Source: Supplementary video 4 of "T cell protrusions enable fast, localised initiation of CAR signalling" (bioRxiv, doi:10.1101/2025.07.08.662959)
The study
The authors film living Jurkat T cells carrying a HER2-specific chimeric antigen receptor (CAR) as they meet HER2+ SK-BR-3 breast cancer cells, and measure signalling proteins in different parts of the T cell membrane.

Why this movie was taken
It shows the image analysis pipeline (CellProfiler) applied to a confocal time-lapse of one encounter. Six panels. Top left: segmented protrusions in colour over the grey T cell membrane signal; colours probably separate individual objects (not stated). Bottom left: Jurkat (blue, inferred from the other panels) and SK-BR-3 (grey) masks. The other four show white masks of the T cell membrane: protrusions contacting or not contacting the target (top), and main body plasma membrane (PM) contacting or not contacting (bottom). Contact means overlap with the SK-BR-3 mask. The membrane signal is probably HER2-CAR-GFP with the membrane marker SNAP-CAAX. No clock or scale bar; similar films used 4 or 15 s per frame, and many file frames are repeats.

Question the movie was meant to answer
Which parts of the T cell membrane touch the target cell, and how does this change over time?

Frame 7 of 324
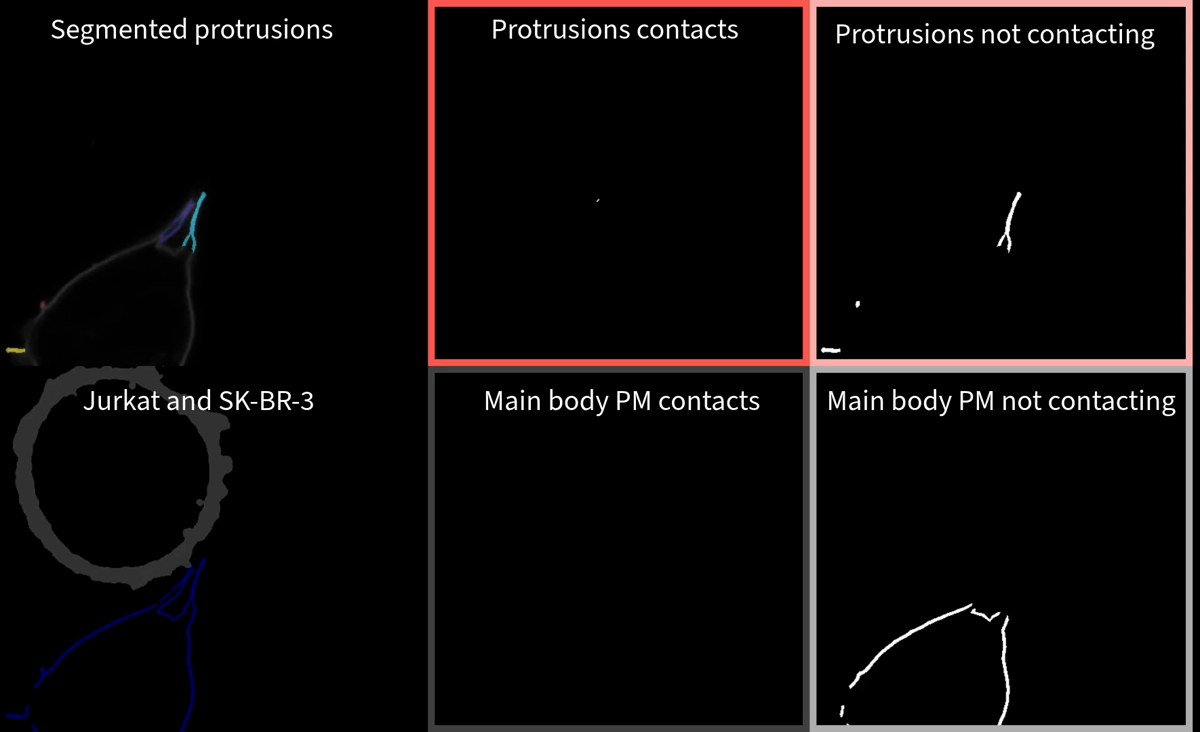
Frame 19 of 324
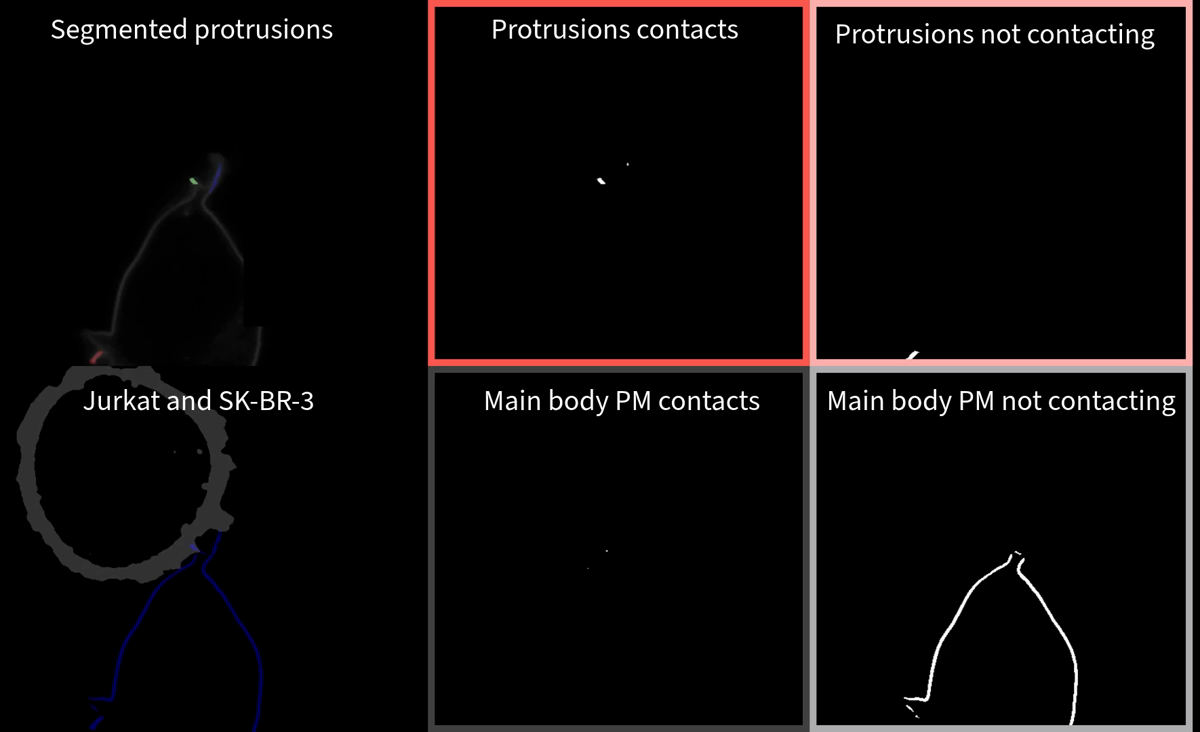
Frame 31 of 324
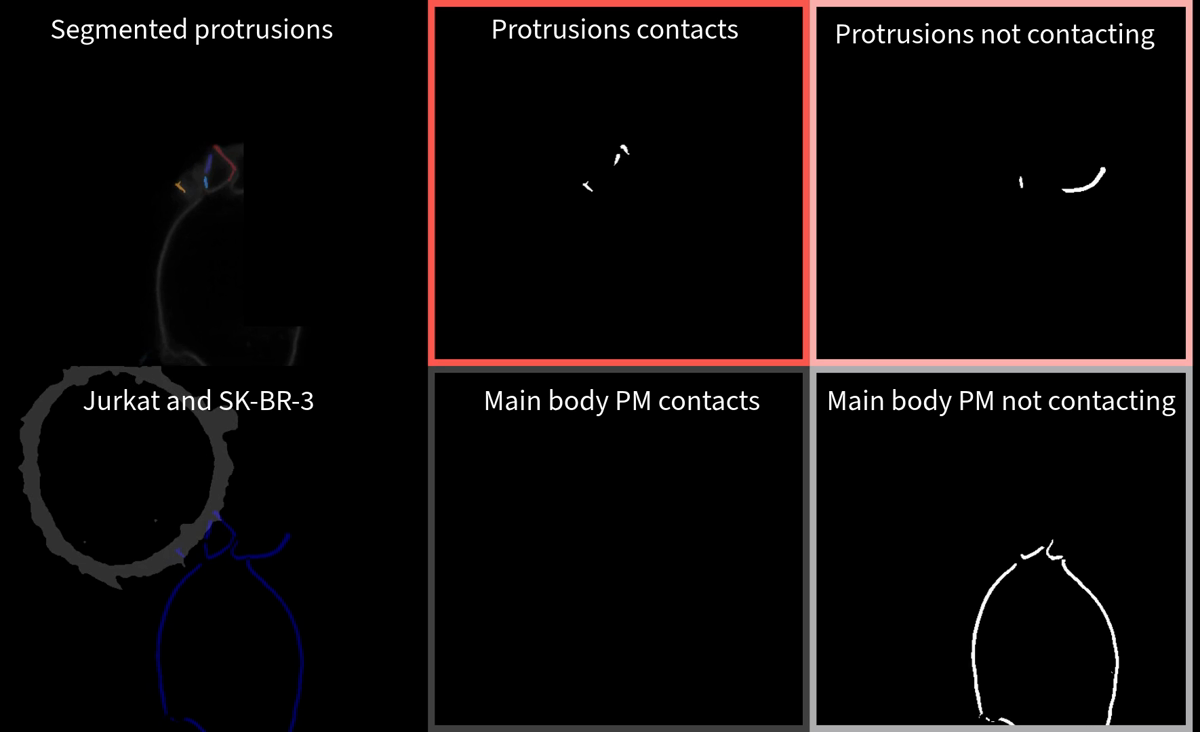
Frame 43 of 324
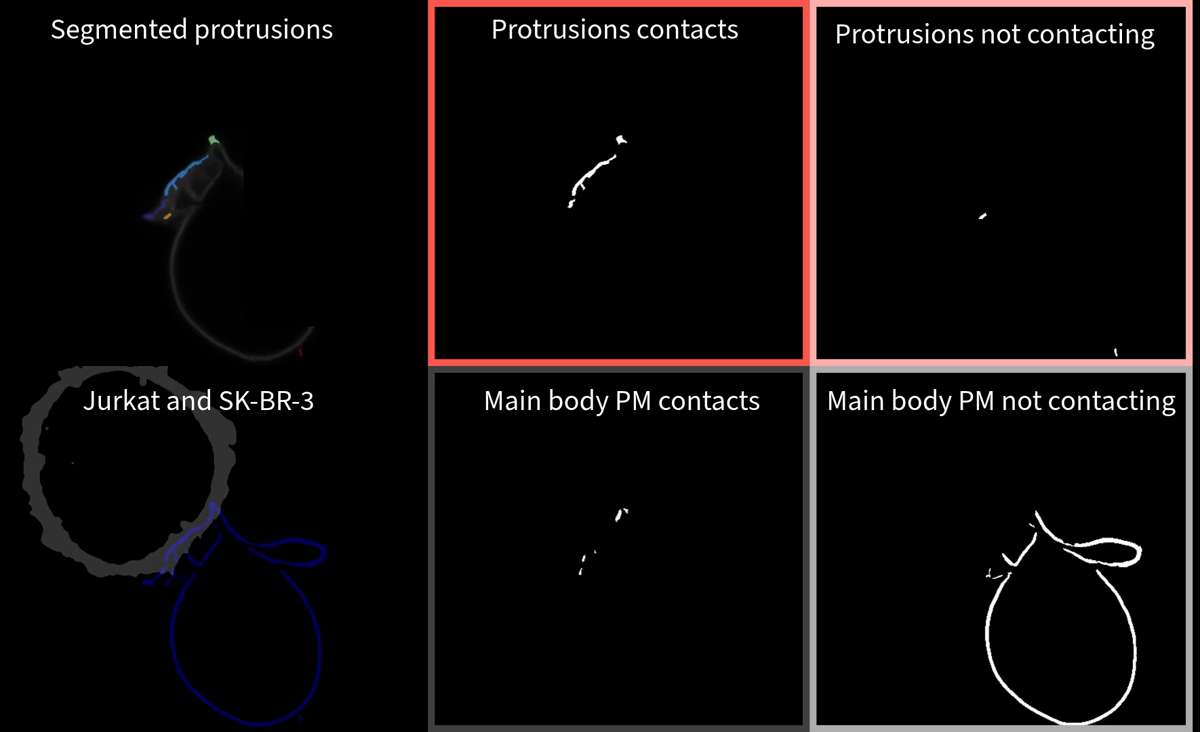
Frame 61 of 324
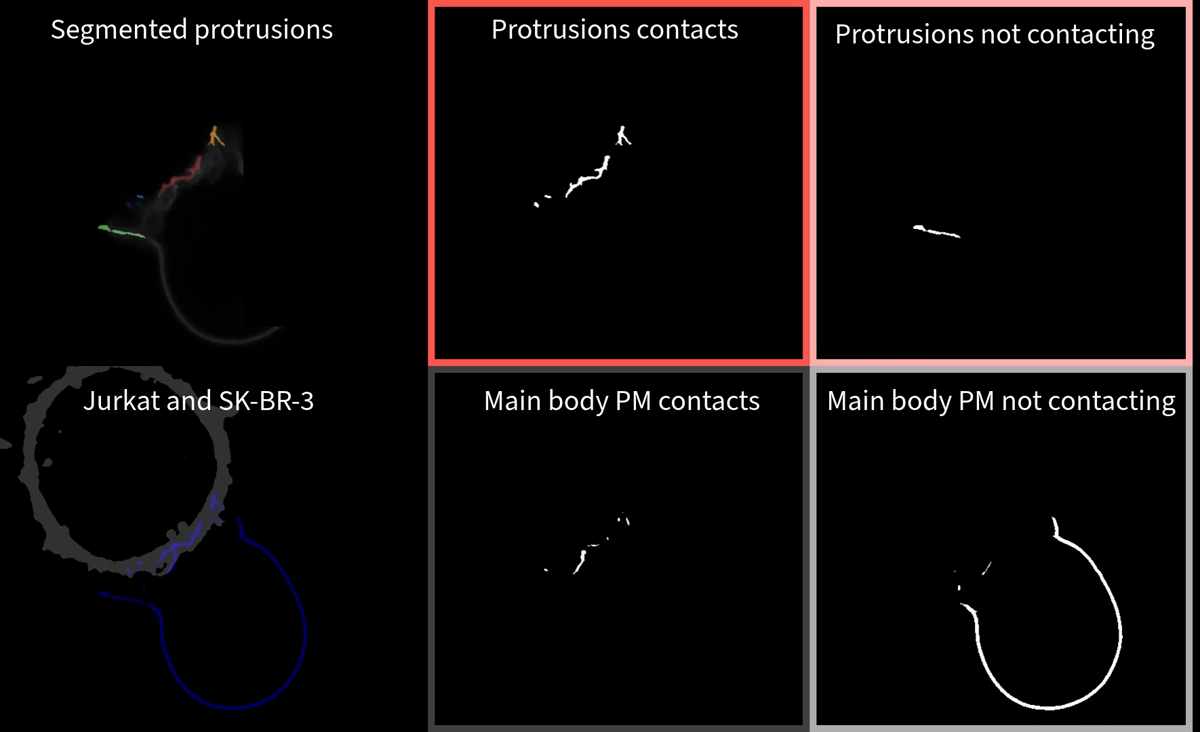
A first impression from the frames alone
The first protrusion-tip contact ends up at one edge of the synapse, and contact grows away from it in one direction. The first contact speck (7) and the apical contacts that follow (19-37) lie close to the place on the target where the far-shoulder protrusion patch still sits at 319. The target ring barely moves. From 43 the contact line extends mainly from this site toward the fan end, and on the shoulder side it only creeps a little farther up the target. A symmetric model, with the first touch at the centre of a growing contact, would predict spreading both ways. Inference: an early tip contact may act as a lasting hinge that sets synapse polarity, and the body swings in on the side where it already lies. Simple geometry, with the body approaching from one side, could give the same result.

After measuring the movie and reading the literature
First touch lies mid-synapse, not at its edge
In one filmed encounter, the spot on a cancer cell first touched by a CAR T cell's protrusion ended up inside the later contact rather than at its edge, and none of five measurable encounters ended with the first touch at an edge, so a first-touch "hinge" is not supported.

Tests first. The edge claim needs the first-touch point located in the later interface (run; came out against it), other encounters (run, approximate; 0 of 4 end that way), target rotation excluded (only to about frame 109), and 3D data and signalling at the point (cannot be run here). The result concerns single planes of five encounters.

The first reader proposed that the T cell's first protrusion touch becomes a lasting edge, or hinge, of the synapse. The main movie holds 54 distinct images. Measured around the target ring, the first contact, a 7-pixel speck at frame 7, lies at about 53 degrees. In the 38 distinct images from frame 97 the interface runs from about 1 to 102 degrees. The first touch sits at 0.49 of that length (range 0.39-0.76) and at an edge in 0 of 38. Dilating the target mask or dropping registration does not change this.

What misled the eye is a shift before the main interface forms. Between frames 7 and 37 segmented contact moves about 26 degrees toward the shoulder. Contact then extends from 22-70 degrees at frame 43 to the fan side, so growth is mainly toward the fan if the frame-37 patch is taken as the start. From the first touch it is about 50 degrees each way.

Some measurements cut against a tidy central picture. The fraction reaches 0.76 in the last frame as the fan end retreats. Segmented contact at the first site breaks off and returns, although faint unsegmented membrane lies there in frames 25-37. The pipeline keeps only thresholded line-like signal, so missed membrane is plausible but unproven. The overlap at the later shoulder site does persist, even though the protrusion patch drifts.

Other movies: the first touch ends at about 0.60 in video 1, 0.47 in video 7 and 0.27 in video 8. Video 5 is edge-like through frame 31 of 40, then contact passes the site. So 0 of 5 encounters end with an edge, but 1 of 5 looks so for a time, and central position is not a rule either.

The paper reports protrusion-first contact, flattening and the protrusion share of contact; I found no analysis of first-touch position. The nearest paper opened, PMC4448150, describes projection-first contact and rapid reorganisation in CTLs. Nothing new is left standing.

Seen: positions and ends. Untested: cause, anchoring, third dimension. My conclusion is ordinary stepwise spreading to both sides in this encounter (about 75%). A weaker idea, that a second early contact briefly sets an edge, fits 2 of 5 encounters, but approach geometry explains it equally well.

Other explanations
(1) First touch as lasting edge or hinge: about 4%. Against: 0 of 38 late images and 0 of 5 encounters at the end; for: video 5 is edge-like through frame 31, and the main-movie shoulder end pauses in frames 25-103, though about 30 deg from the first touch. (2) A later shoulder contact (frames 25-37) as temporary anchor while the fan side fills: about 11%. For: about 70 deg of fan growth against about 25 deg on the shoulder side from the 27 deg patch. Against: the protrusion patch there is not continuous, and approach geometry predicts the same. (3) The early shift is wholly segmentation or focal plane: about 8%. For: unsegmented signal at 50-62 deg. Against: almost none over the target below 38 deg in frames 7-13. (4) Target rotation: about 2%. Early tracked shift is opposite to the contact shift; unresolved after about frame 109.

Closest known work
Nearest: PMC4448150 (opened, passages): CTLs meet targets through leading-edge actin projections, then actin moves to the synapse periphery within about 1 min. Same: protrusion-first contact, then reorganisation. Differs: 3D and TCR-driven; passages read do not place the first touch relative to the edges. PMC3936284 (opened, passages): early contact only at projection tips, later flattening needs Zap70 activity. PMC2707003 (opened, passages): NK spreading on coated glass is symmetrical on an activating ligand, asymmetrical on LFA-1 ligand. PMC12265740 is the source preprint, read through its DOI. Left as new: nothing established; only the position of the first touch in five single-plane films, which refutes the proposed edge.

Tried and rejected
Ring-texture rotation tracking: usable early, then unreliable (correlation about 0.3, implausible jumps), not used for correction. First contact measure in the raw movies (fixed circle, strict target mask) dropped frames; replaced by a per-frame fit, still noisy in frames 1-5 of videos 7 and 8. Clocks read 00:00 in videos 2, 7 and 8, so no rates. Videos 3, 6 and 9 not opened. Tests that cannot be run here: 3D stacks, many encounters, CAR or CD45 signal followed at the first-touch point in this mask movie.

